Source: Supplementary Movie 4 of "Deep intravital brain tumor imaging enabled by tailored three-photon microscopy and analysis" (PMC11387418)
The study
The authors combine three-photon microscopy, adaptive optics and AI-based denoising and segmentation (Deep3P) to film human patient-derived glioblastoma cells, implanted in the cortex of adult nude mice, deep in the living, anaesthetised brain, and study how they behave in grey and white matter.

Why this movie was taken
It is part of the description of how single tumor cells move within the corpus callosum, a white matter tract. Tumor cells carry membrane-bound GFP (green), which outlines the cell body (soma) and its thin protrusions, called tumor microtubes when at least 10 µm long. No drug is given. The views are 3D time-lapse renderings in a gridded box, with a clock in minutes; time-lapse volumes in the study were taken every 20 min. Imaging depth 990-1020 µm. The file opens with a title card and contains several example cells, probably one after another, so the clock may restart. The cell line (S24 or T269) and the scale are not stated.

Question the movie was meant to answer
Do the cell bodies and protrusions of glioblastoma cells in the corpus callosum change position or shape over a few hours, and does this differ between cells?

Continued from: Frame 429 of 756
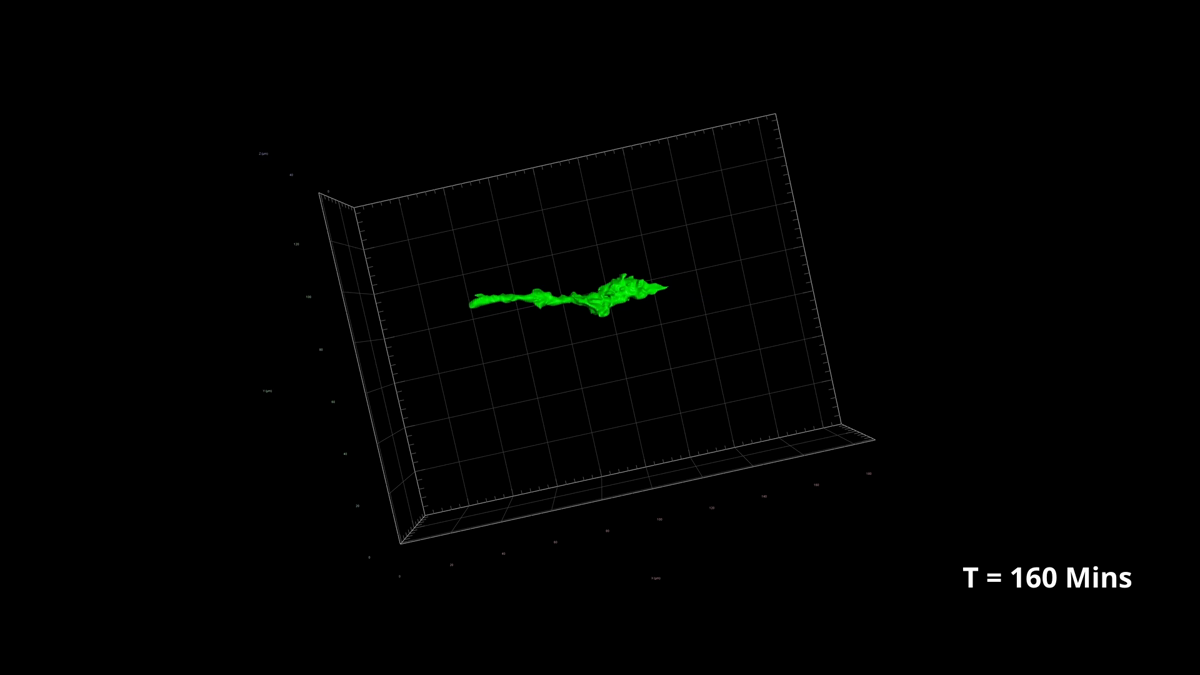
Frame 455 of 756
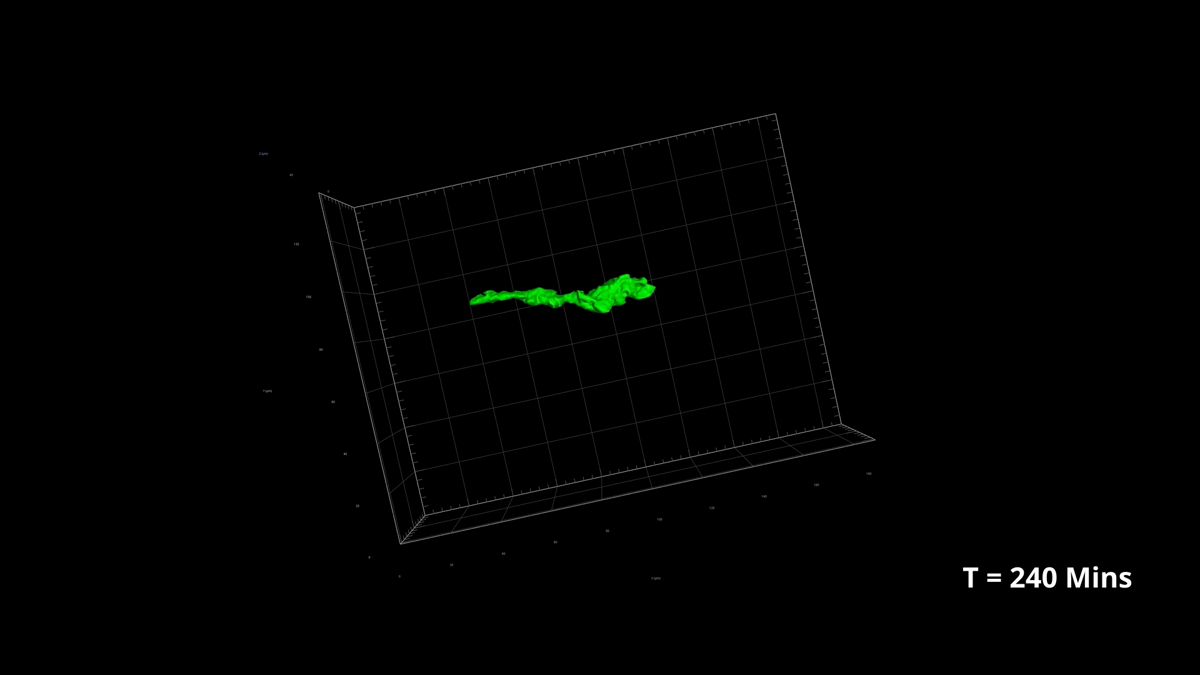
The second glioblastoma cell has slowed: its rear continues to be drawn in, but only by about 6 µm over 80 min (assuming 20 µm grid steps), compared with about 30 µm in the preceding 160 min. The pointed tail becomes a blunt end by 240 min, probably because the last trailing strand has released and been absorbed by contraction of the rear cortex.

The front does not gain what the rear gives up. The leading tip is back at its earlier grid position after a small variation at 200 min, so the process remains anchored and nearly 50 µm long. The thick cell body still sits behind the narrow neck. The process looks somewhat fuller around its midway swelling, which could be cytoplasm pushed forward, but its calibre varies too much between volumes to be sure.

The stall strengthens the idea of a bottleneck for the unlabelled nucleus, though weaker pulling would look similar. So far, shortening from the rear is clearer than full somal translocation.

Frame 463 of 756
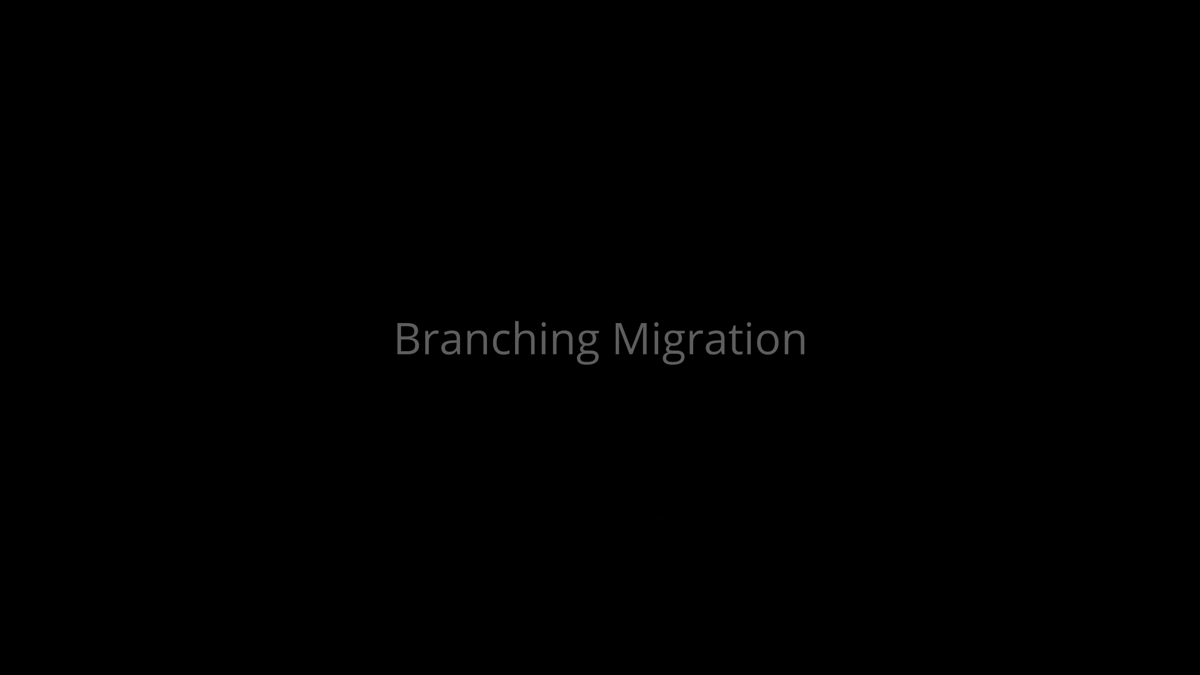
No glioblastoma cell is on view; the second cell's record ends at 240 min with its tip still anchored and its thick body still behind the narrow neck. Whether the soma would later have passed into the process, completing the translocation that the authors' label implies, remains open.

The card classes the next example as branching migration. In migrating interneurons, the leading process splits, the branches sample different directions, and the nucleus moves into one while the others retract, so choosing a branch steers the cell. Glioblastoma cells may do the same, with actin-driven outgrowth forming branches and local adhesion and microtubule entry probably stabilising the winner.

In the corpus callosum, aligned fibres might leave few useful side routes, so branches may run at shallow angles or be short-lived. The test is whether a branch appears or is lost between volumes and whether the soma then follows one; a forked shape alone would not show steering.

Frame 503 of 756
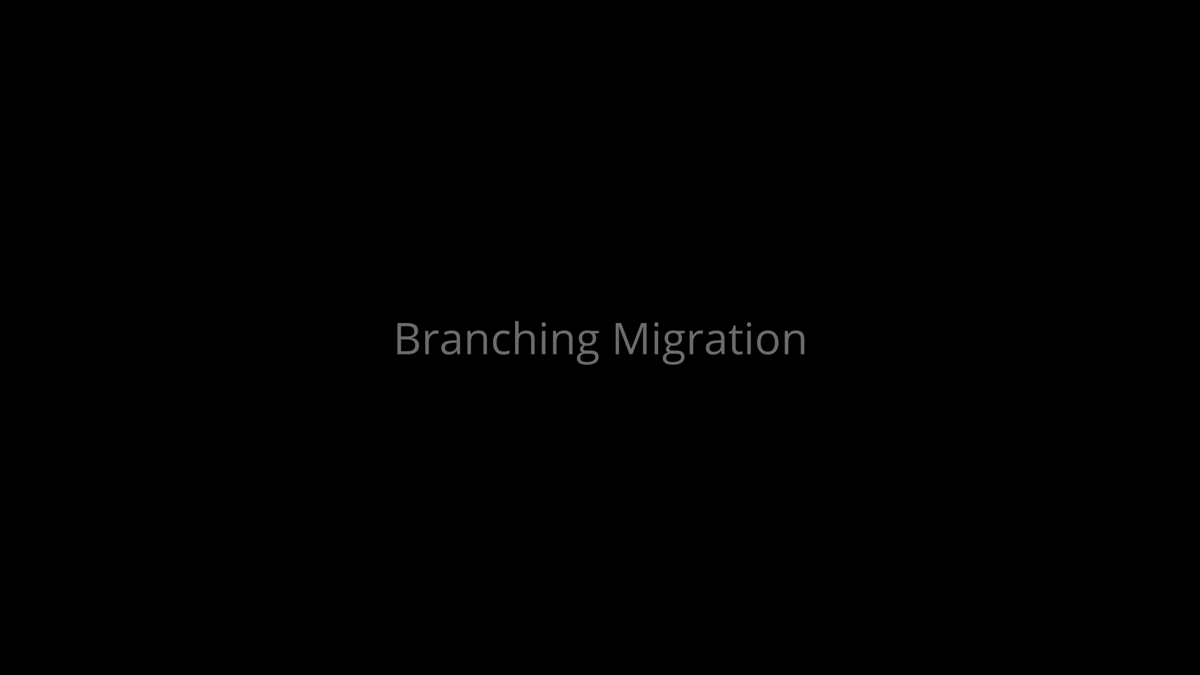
No glioblastoma cell is on view yet and no biological time has passed: the card still gives only the authors' class, branching migration, so whether this cell chooses between branches remains untested.

One distinction matters before it appears. A fork can arise in two ways: the leading tip itself may split, or a new side branch may sprout from the shaft or soma behind it. Tip splitting would suggest that the front meets two passable routes at once, perhaps where fibre bundles part, whereas sprouting behind the tip would suggest that the cell can start a new direction without giving up its existing anchor. Loss of a branch also needs care, because the second cell's tail seemed to break and then reappeared, so a thin branch absent from a single volume may only have fallen below segmentation. Absence over several volumes, with its tip drawing back toward the fork, would be better evidence of retraction.

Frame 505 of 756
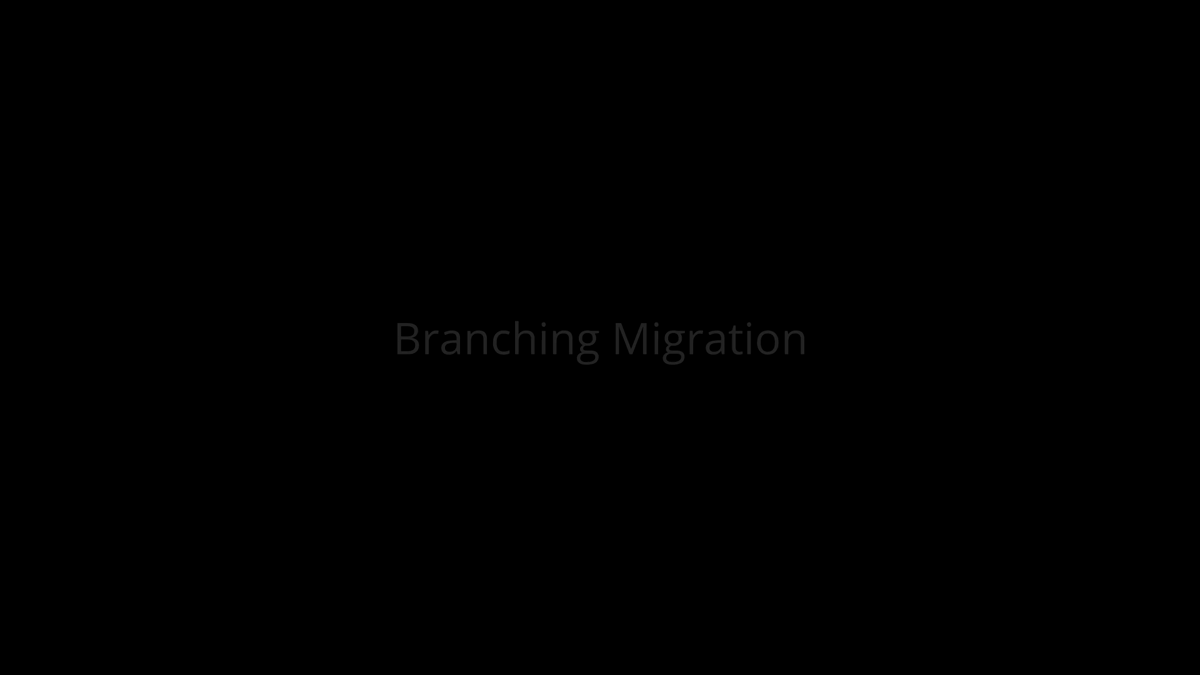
No glioblastoma cell is on view and no biological time has passed: the card naming branching migration is only fading out, so the third cell's behaviour is still unknown.

The first two cells do give something to compare it with. Both kept one main leading process, apart from small spurs that did not last, and moved, or gathered themselves, along one axis, so neither showed any choice of direction. If the third cell carries more than one process at its front, its branches probably pull against each other, each through its own adhesions, and the nucleus would tend to follow the better-anchored one. A soma that stays at the fork while the branches change would suggest a cell still exploring, whereas a soma that enters one branch would show that it has committed.

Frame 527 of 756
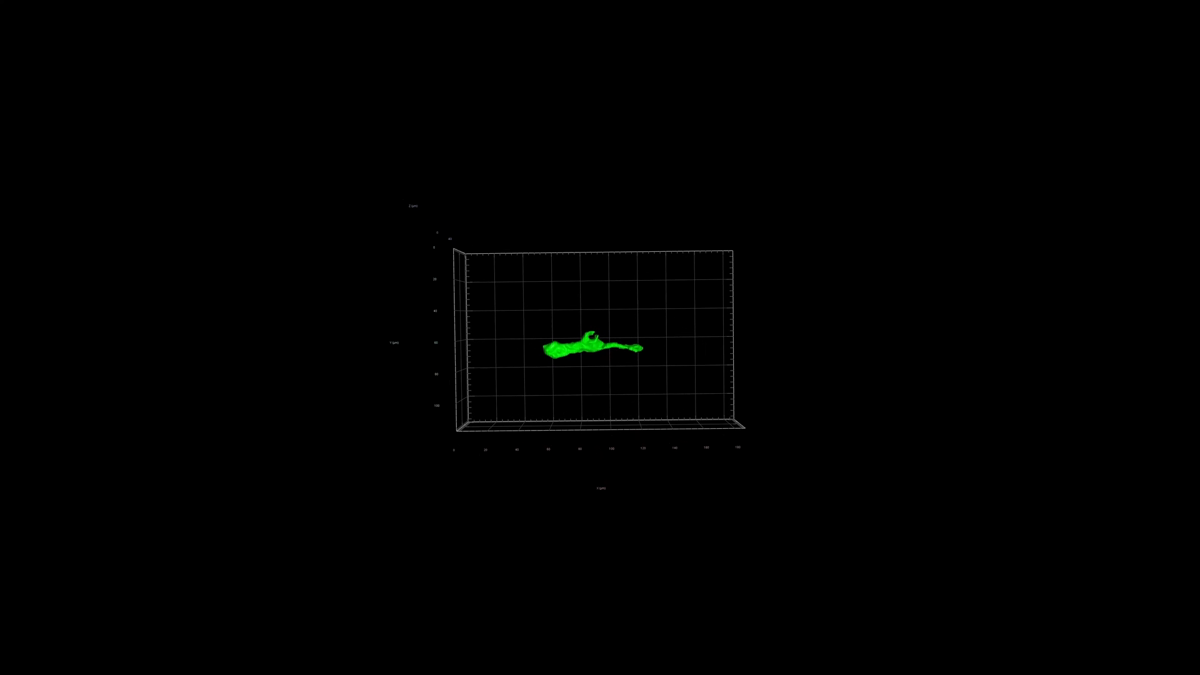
The third glioblastoma cell already has a possible choice point at its front: the thick body gives rise to a thin process with a swollen tip, and a short, stubby projection rises at a steep angle near the process base. With ticks that appear to be in 20 µm steps, the cell spans about 65 µm and the thin process about 25 µm, enough to count as a tumor microtube; the projection, at roughly 5-8 µm, does not yet qualify.

Its position suggests a side branch sprouting behind the tip rather than a split tip, so the cell could probe a second direction while its main process stays attached. It could equally be a retracting branch, or a bulge of the cell body between fibres. The nucleus, unlabelled, probably lies in the thick part.

No clock is running, and cell and box enlarge together, so this is a starting posture; neither branch growth nor migration has been shown.

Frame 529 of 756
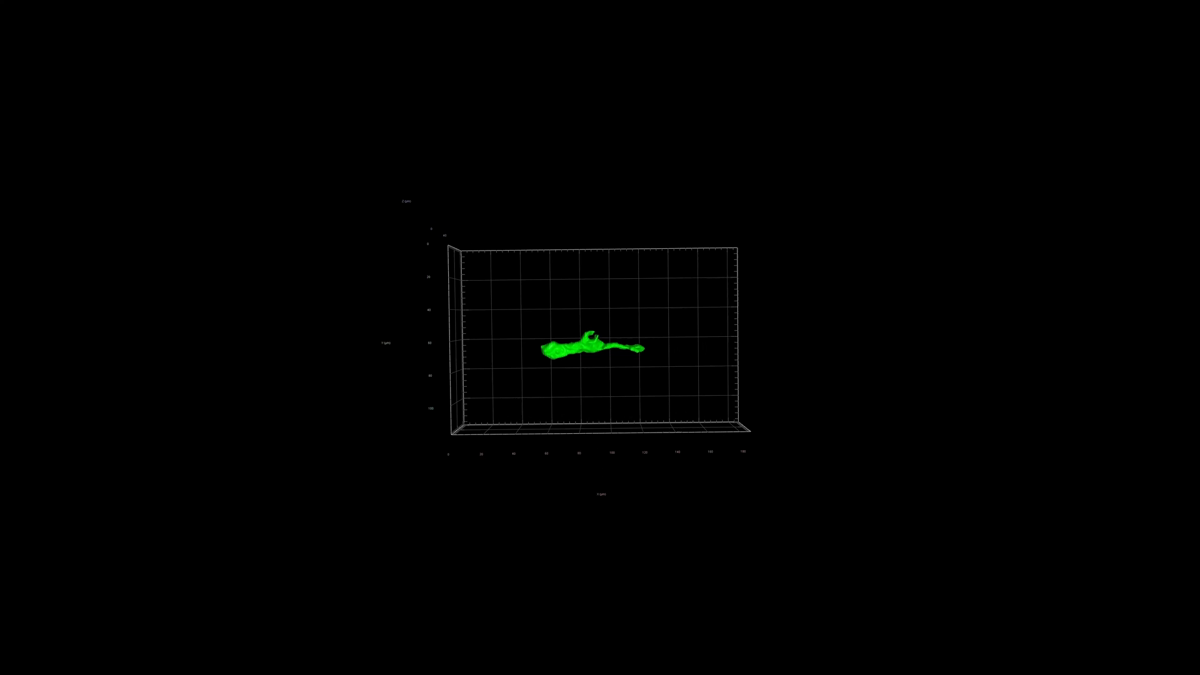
The third glioblastoma cell has not moved or remodelled: body, thin process and side projection keep their proportions and grid positions as the view enlarges, so this is still the starting posture.

The closer view refines the projection, which is not a simple stub. It rises about 8-10 µm from the front of the cell body, then hooks over toward the thin process, where a smaller spur reaches up to it across a gap of a few micrometres. The cell may be sending out two small protrusions at once, as actin-driven probing would, or its membrane may be wrapping an unlabelled object such as an axon. A single loop too thin to segment across its top would look the same.

The axis now reads in 20 µm steps, supporting the earlier lengths. If this is a branch being tested, it should lengthen along a new direction or withdraw over several volumes; a persistent hook would favour wrapping.

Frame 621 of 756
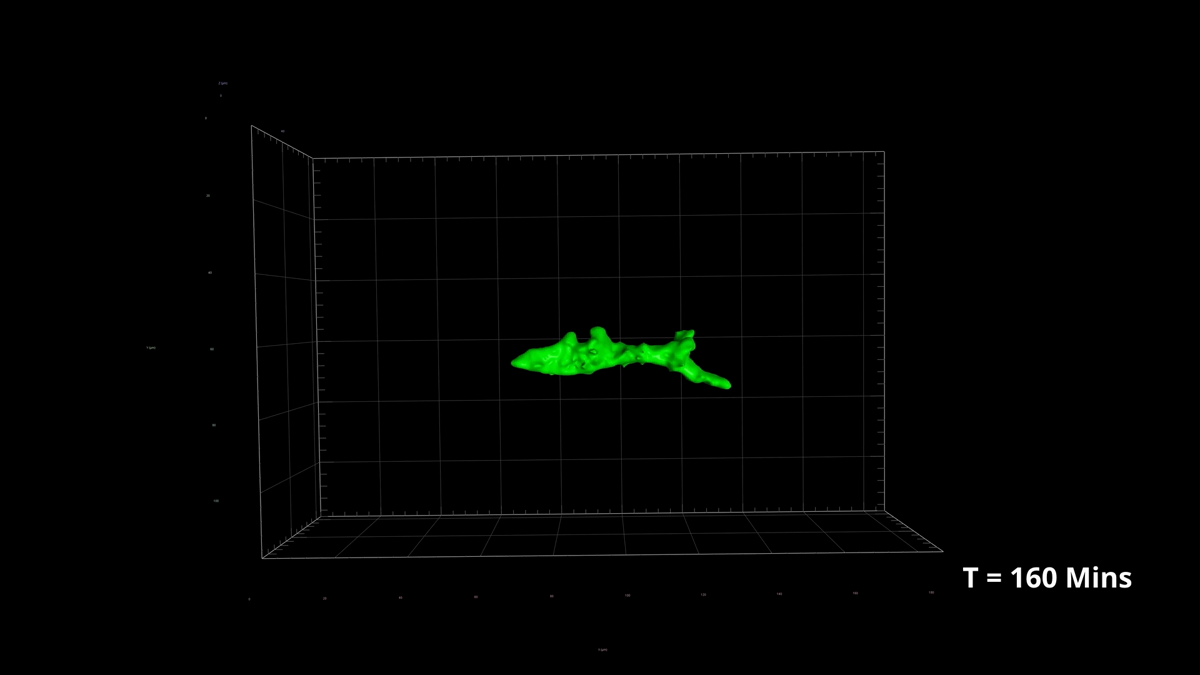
The third glioblastoma cell is testing two directions at its front while its body creeps forward. Its leading tip shows two small lobes at 20 min and a clear fork by 40 min, so the main branch point arises by tip splitting, not from the side projection I first suspected. The upper branch is about 10 µm long at 40 min and shrinks to a spur by 60 min, but extends again to about 8 µm by 140 min and is still there, lumpier, at 160 min. The lower one persists throughout and becomes a slender branch of roughly 15 µm, probably because its adhesions and microtubules are better stabilised. Repeated extension and withdrawal of branches is also how migrating interneurons choose a direction [PMC7642122].

From 80 min the process thickens up to the fork, consistent with cytoplasm moving in, while the rear tapers. Between 0 and 160 min, rear and foremost tip each advance about 11-13 µm. The main body has not entered a branch and the losing branch has not disappeared, so steering is unproven.

The side hook forms a closed ring from 20 to 60 min, then opens into stubs by 80 min. Its base holds position as the rear approaches, suggesting temporary wrapping of a fixed, unlabelled structure, perhaps an axon.

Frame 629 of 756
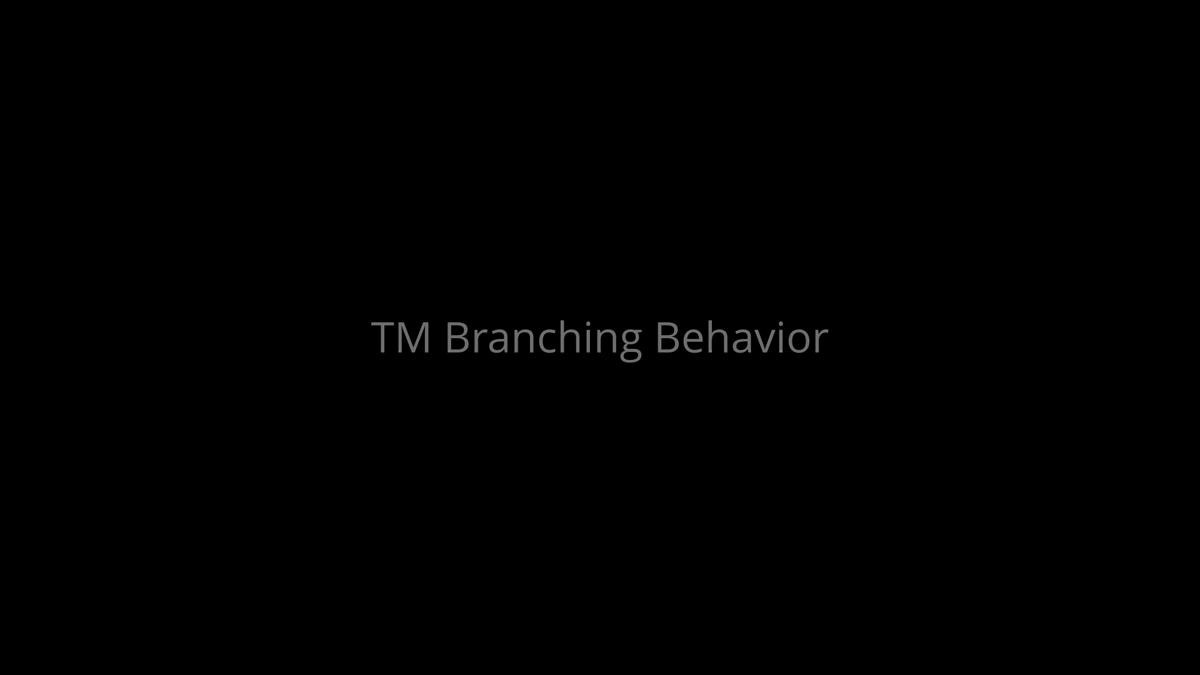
No glioblastoma cell is on view. The third cell was last seen at 160 min with its main body still behind the fork and its lower branch the longer of the two, so whether the soma would have followed that branch remains open.

The card now names tumor microtube (TM) branching behaviour, moving the focus from how the soma travels to how the microtube itself remodels. In other work, microtubes contain actin and microtubules, depend partly on the growth-cone protein GAP43, and serve both invasion and connection of tumor cells into networks. Branching therefore need not mean steering: a cell could scan its surroundings, or seek partners, while its soma stays put. New branches probably start as actin-driven protrusions and last only if adhesions and microtubules support them.

Useful tests are whether branches arise at the tip or along the shaft, how many volumes they survive, and whether the soma moves at all.

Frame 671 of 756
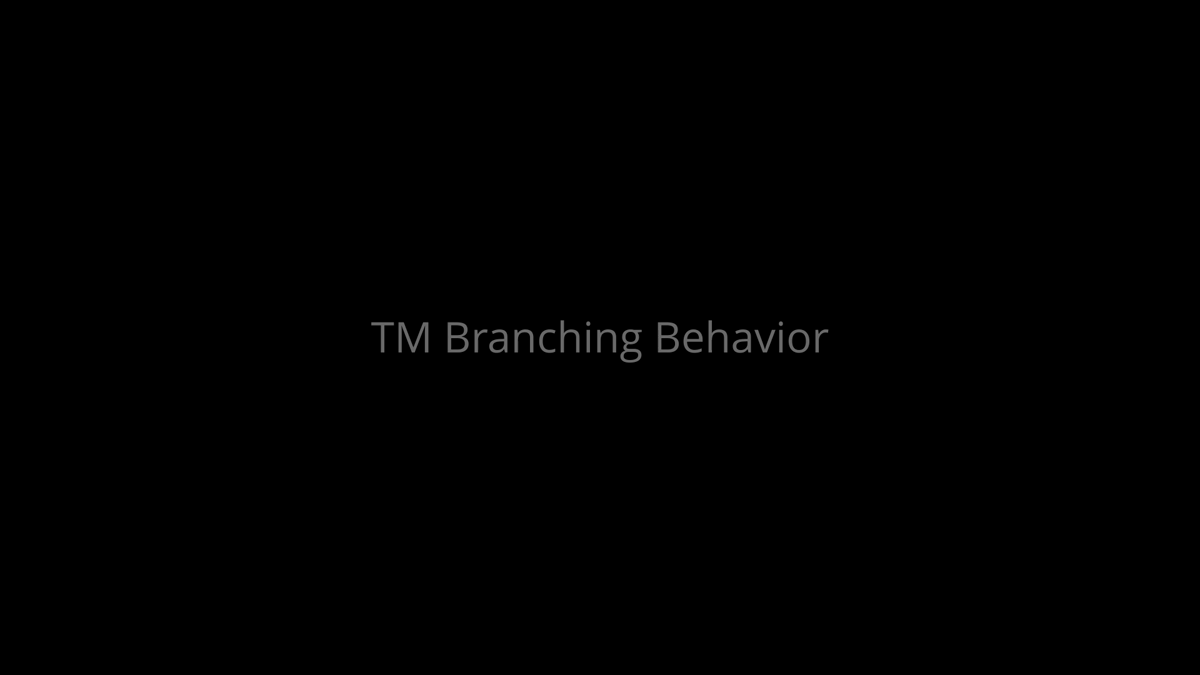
No glioblastoma cell is on view yet and no biological time has passed: the card naming tumor microtube branching behaviour is only fading out, so whether the next cell's microtubes branch remains untested.

The third cell sets the comparison. Its tip fork formed within about 40 min, and the two branches then fared differently, one shrinking to a spur within 20 min and regrowing later while the other lengthened. If the next cell behaves alike, a branch should appear or shorten within one or two volumes, which would fit actin-driven probing followed by selective stabilisation. Branches that keep their length for hours would instead suggest microtubule-supported, well-anchored extensions. With volumes 20 min apart, protrusions that form and vanish between them would be missed, so any turnover seen would be a minimum. A branch could also reach another cell's process, but membrane GFP alone would not show that the two had connected.

